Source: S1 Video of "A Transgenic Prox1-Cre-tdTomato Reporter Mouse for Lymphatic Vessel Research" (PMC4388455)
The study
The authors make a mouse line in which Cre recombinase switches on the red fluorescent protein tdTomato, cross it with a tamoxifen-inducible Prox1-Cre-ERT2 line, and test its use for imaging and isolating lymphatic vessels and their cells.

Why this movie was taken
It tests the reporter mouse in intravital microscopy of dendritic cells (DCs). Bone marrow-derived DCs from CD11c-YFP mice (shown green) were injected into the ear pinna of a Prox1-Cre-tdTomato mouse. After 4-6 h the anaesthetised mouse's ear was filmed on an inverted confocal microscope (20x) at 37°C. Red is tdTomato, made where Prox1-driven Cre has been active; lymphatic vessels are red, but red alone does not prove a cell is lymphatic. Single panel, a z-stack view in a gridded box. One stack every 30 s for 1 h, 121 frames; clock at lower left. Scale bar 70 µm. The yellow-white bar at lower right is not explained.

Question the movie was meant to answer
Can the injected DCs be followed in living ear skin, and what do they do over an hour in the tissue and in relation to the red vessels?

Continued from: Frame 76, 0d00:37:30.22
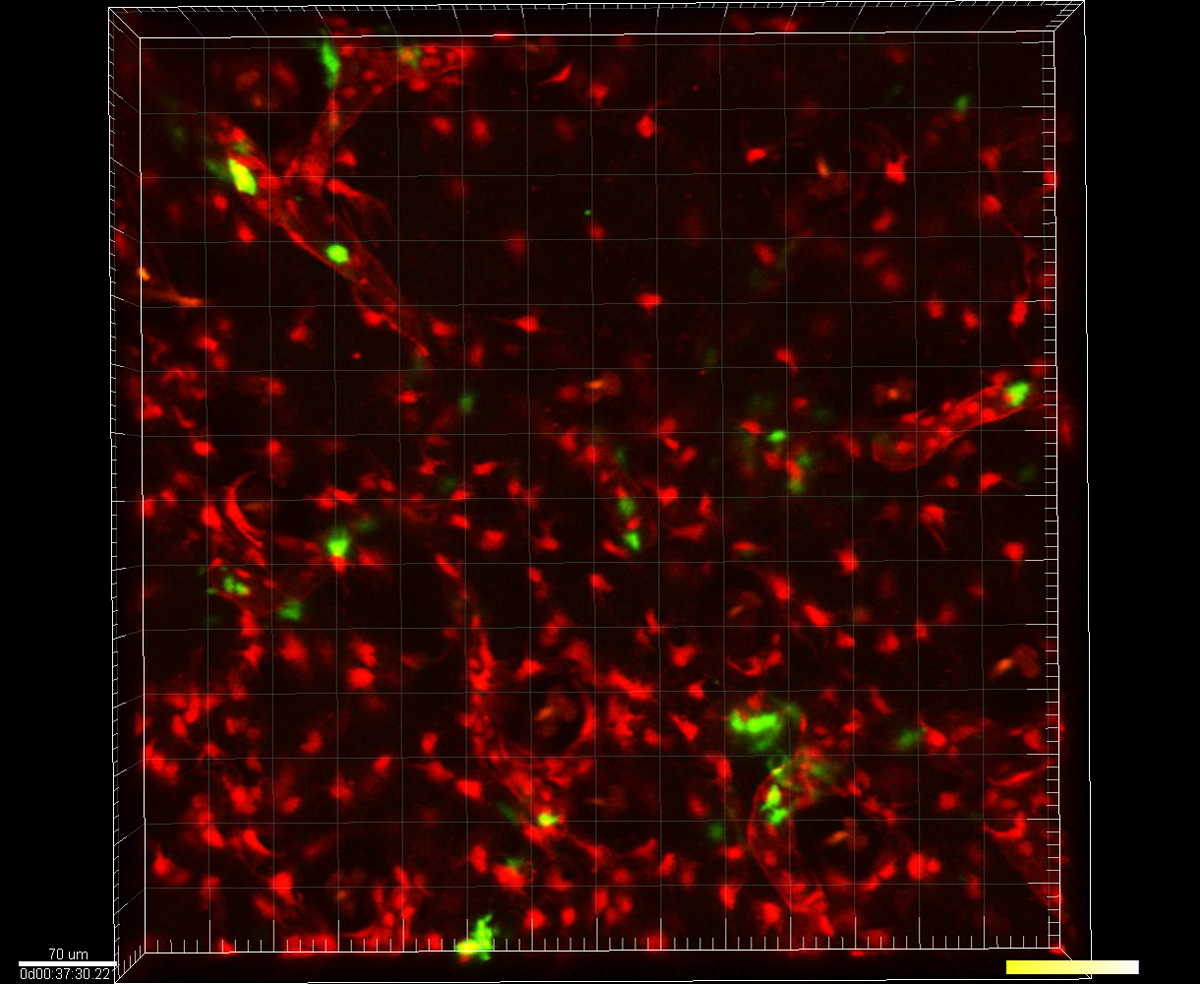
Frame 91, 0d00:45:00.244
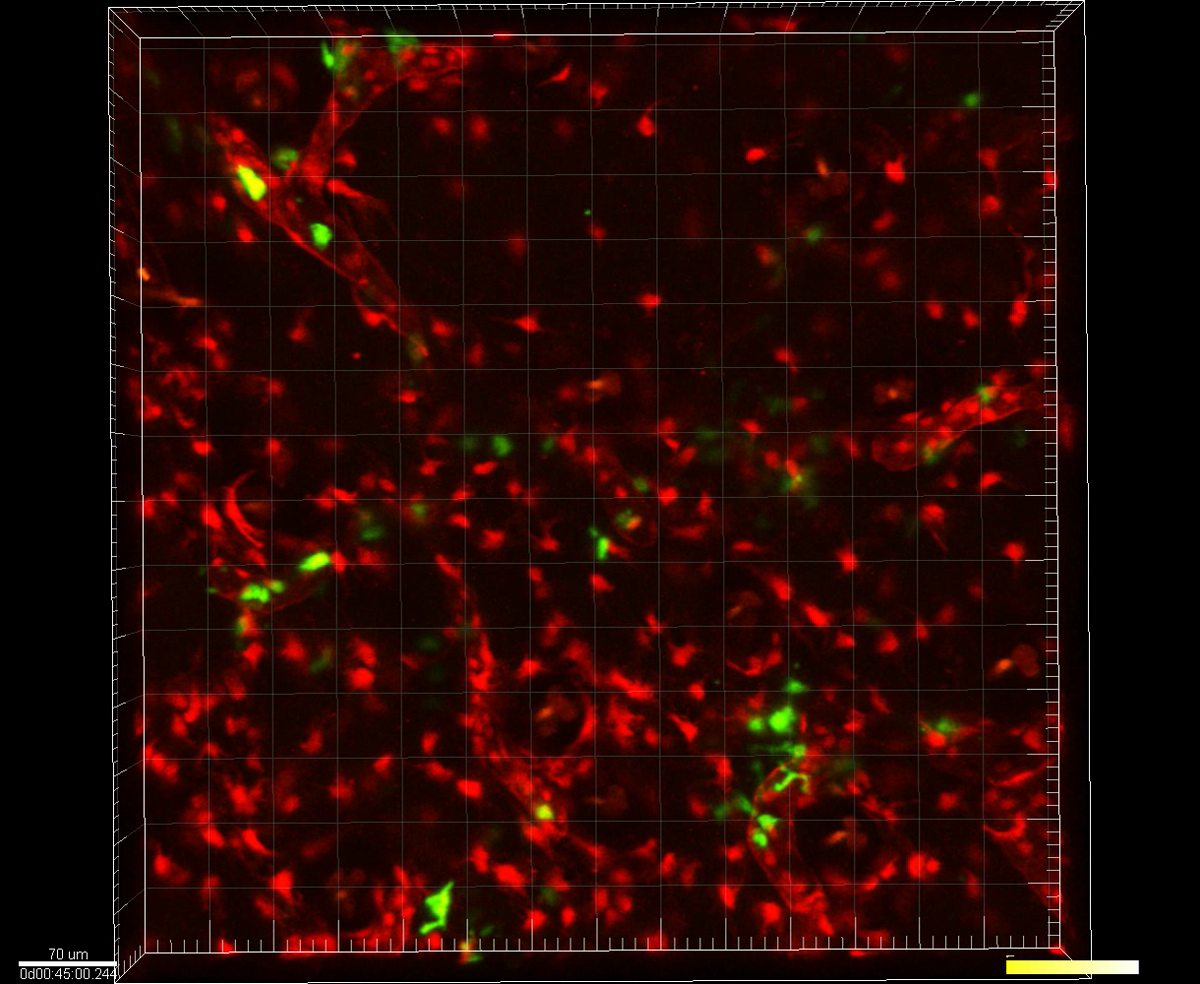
A DC completes its move into the long vessel. In S2 Video's sections its body sinks about 5 µm further from 37:00 to 43:00 and by 43:30 fills the rounded tip, enclosed by the wall; it then turns and crawls about 15-20 µm back up the vessel. Moving once inside agrees with the luminal crawling known from other work (PMC3856852).

Elsewhere DCs at vessel walls keep leaving and returning. Near the end of the cup-shaped vessel, the bright DC backs about 20 µm into the tissue, then returns and lengthens along the wall. One DC leaves the short blunt segment near its tip, while another stays over it. At the curved vessel, the bright cluster separates: one cell rounds up, moves away, then comes back; another thins into branched strands along the wall, probably by actin polymerisation; a third advances about 20 µm down the limb.

The rounded DC in the upper-left outline drifts forward, then reverses toward the junction at roughly 8 µm/min, while the recent arrival barely moves. The right-hand DC dims and shifts some 25 µm back toward the rounded end. Below it, a second DC emerges at that end and moves about 30 µm along the wall, so traffic there runs both ways. The lowest interstitial DC branches, then pulls itself roughly 30 µm.

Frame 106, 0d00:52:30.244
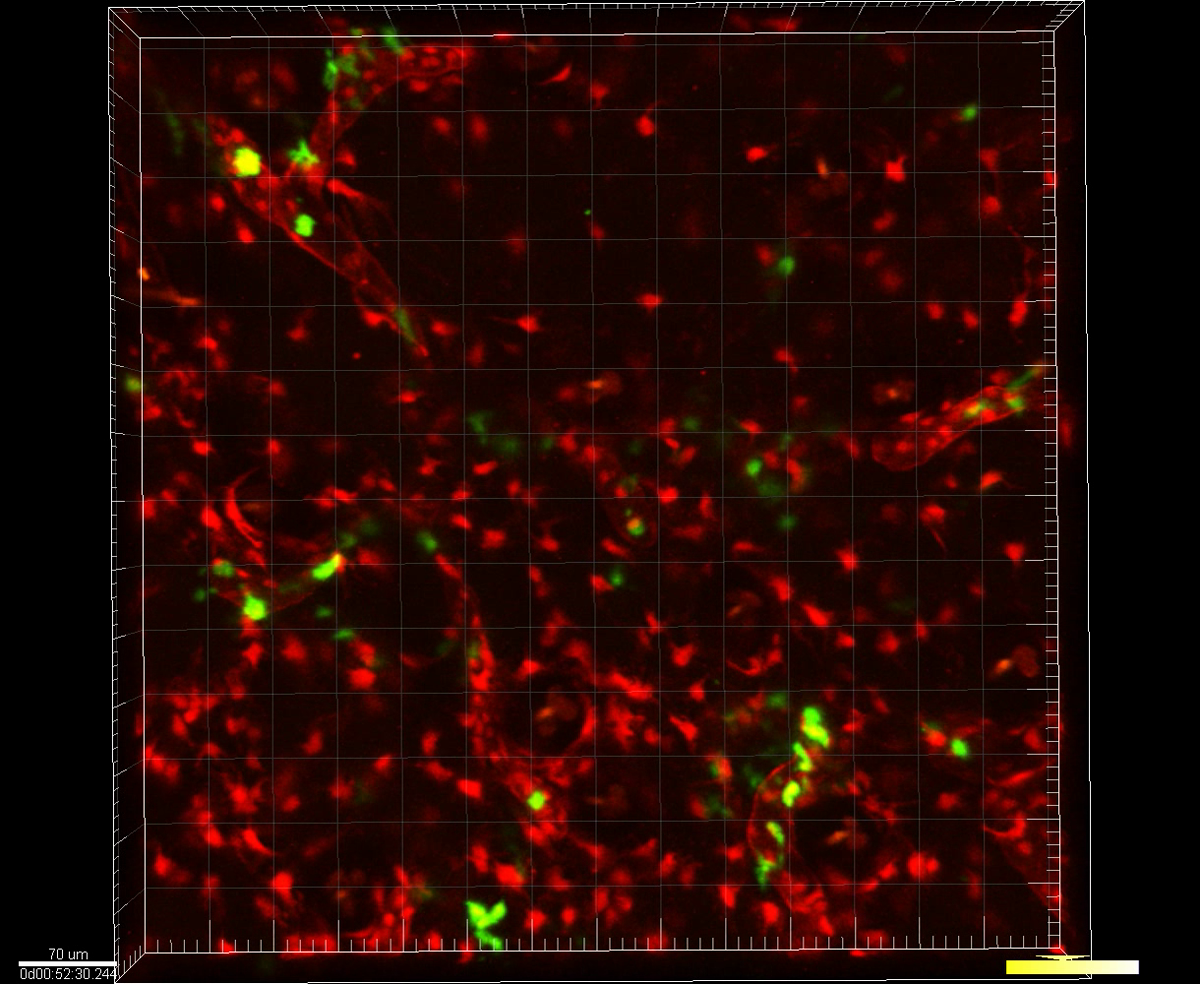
The DC inside the long vessel's lower end is patrolling. It runs about 20-30 µm up the vessel, back to the tip and up again, staying within the lumen in S2 Video's sections. It does not drain away, as expected in initial capillaries: in mouse ear skin, about three quarters of DCs there alternate crawling with arrest, and passive transport begins only in collecting vessels (PMC6440485). At this vessel's upper tip, a dim DC overlaps for at least two minutes, then withdraws 15-20 µm.

The DCs are also collecting on the curved vessel more than before. Thin branched strands of YFP persist along its upper wall for about six minutes, then disappear as compact bodies line the vessel, while the bright DC in the tissue moves roughly 25 µm to its upper end. Cells probably anchor a process on the wall and then contract toward it. A file of cells fits a shared route, perhaps CCL21-rich, but no crossing is resolved there.

Along the right-hand vessel, the second DC advances about 45 µm away from the rounded end, pausing midway, and a dim DC from the tissue joins farther along. In the upper-left vessel, the recent arrival rounds up and the other DC creeps back at about 2 µm/min, while a third brightens and branches at the junction. The lowest interstitial DC stretches sideways, then gathers itself about 35 µm onward.

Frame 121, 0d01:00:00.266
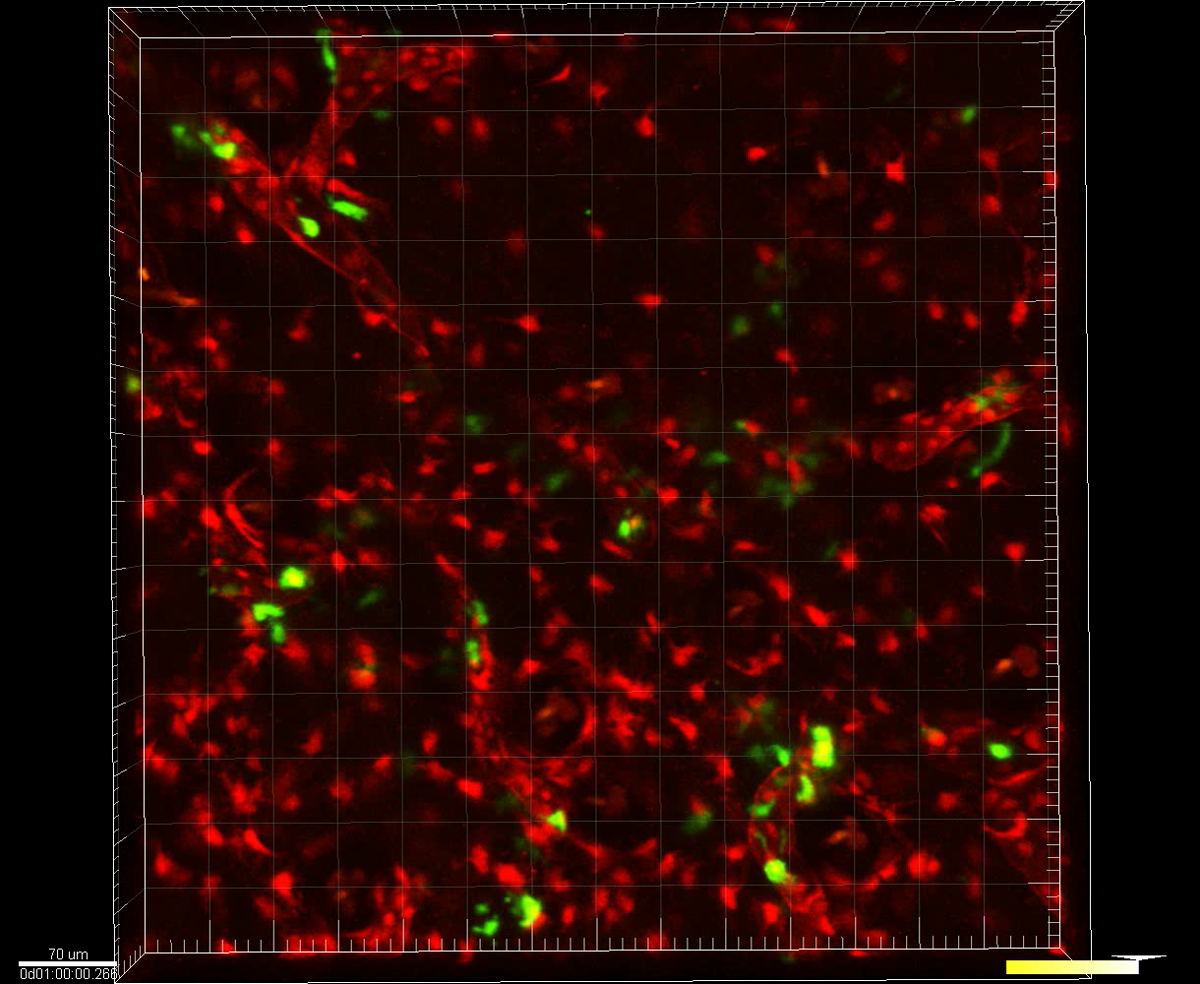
The DCs end the hour still migrating, with far more of them on vessels than at the start. YFP signal overlapping the six main vessel outlines has roughly tripled, from about a fifth to over two fifths of all DC signal. Recruitment and retention by wall cues such as CCL21 would explain this.

The cell that withdrew from the long vessel's upper end returns, brightens and travels about 65 µm along the vessel in five minutes, then slows beside a second DC, so withdrawal was not rejection. At that vessel's lower end, the DC already inside moves to the tip and partly back, still patrolling. At the curved vessel, a compact DC travels about 55 µm down the limb at 7-8 µm/min, plausibly intraluminal crawling, though bright cells stay massed at the upper end. The right-hand vessel's second DC reaches the first, and they can no longer be told apart.

Elsewhere DCs backtrack. At the cup-shaped vessel, the stretched cell rounds up, contacts its neighbour and separates. The upper-left arrival moves back toward the vessel's end, weakening its case as a committed entry, while the junction DC elongates and moves about 50 µm. Beside the right-hand vessel, a DC brightens in the tissue, then stretches into a hook toward the wall.

The reporter thus allows DCs to be followed around stable vessels, and with orthogonal sections it shows one entry, but no sustained drainage.

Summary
Dendritic cells (DCs) must find initial lymphatic capillaries to leave skin. In other studies, CCR7 on DCs reads CCL21 from lymphatic endothelium, and DCs enter through wall gaps, then crawl along the lumen (PMC3856852). Here, YFP-positive DCs moved among tdTomato-positive vessels that kept their positions all hour, although tdTomato dimmed by about a third, probably by bleaching. DCs extended processes and then pulled in their bodies, probably by actin-driven protrusion and actomyosin contraction.

By 4:00, one DC had left the curved vessel's outer edge while another contracted over its wall. Vessels also acted as tracks: between 15:00 and 22:30, a DC ran about 50 µm around the cup-shaped vessel at roughly 16 µm/min. One DC reached the long central vessel's lower end by 15:00, lodged in its wall from about 21:00 to 37:00, lay inside by 43:30, and then patrolled the tip. Reversals were common, including in the upper-left vessel (30:00 to 45:00). DC signal over the six main vessels roughly tripled, rising at the curved vessel from 22:30 onward and again after 45:00.

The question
The movie answers largely yes. Injected DCs can be followed in living ear skin: many stay visible for minutes and change shape and position against stable vessels, as comparing 0:00, 8:30, 30:00 and 1:00:00 shows. Identities become uncertain where cells meet or change depth.

It also shows DCs searching the interstitium, touching vessels, withdrawing, returning and moving along vessel outlines. This projection alone does not resolve wall crossing. The study's S2 Video does for one cell: its orthogonal sections show the long vessel's lower end over the same hour, with the DC passing from outside to inside in about 25 minutes. Other contacts remain candidates, and one at the upper-left vessel moved back toward its end by 1:00:00. No sustained drainage is seen.

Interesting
First, DC signal shifts onto vessels, from about a fifth to over two fifths of all YFP signal, although the outlines cover only some 6% of the field. The shift is clear; its cause is not, since CCL21 capture, luminal retention or depth changes could each contribute. At the curved vessel's upper end, clustering could mark a CCL21-rich patch or shared gap. CCL21 and basement-membrane staining, plus co-injected CCR7-deficient DCs, would test this.

Second, the DC that entered the long vessel shuttles 20-30 µm back and forth near the tip, and DCs reverse along the upper-left outline. This fits luminal patrolling before passive transport in collectors, known from mouse ear (PMC6440485). For the other vessels, position inside is a guess; sections through the stacks and a lymph flow tracer would test it.

Third, the many tdTomato-positive cells between vessels hardly move while DCs pass them. Their stability suggests residents rather than migrating leukocytes; their identity is unknown. They could reflect unexpected Cre activity. Staining for Prox1, LYVE-1, CD31 and CD45, with no-tamoxifen and Cre-negative controls, would test this.

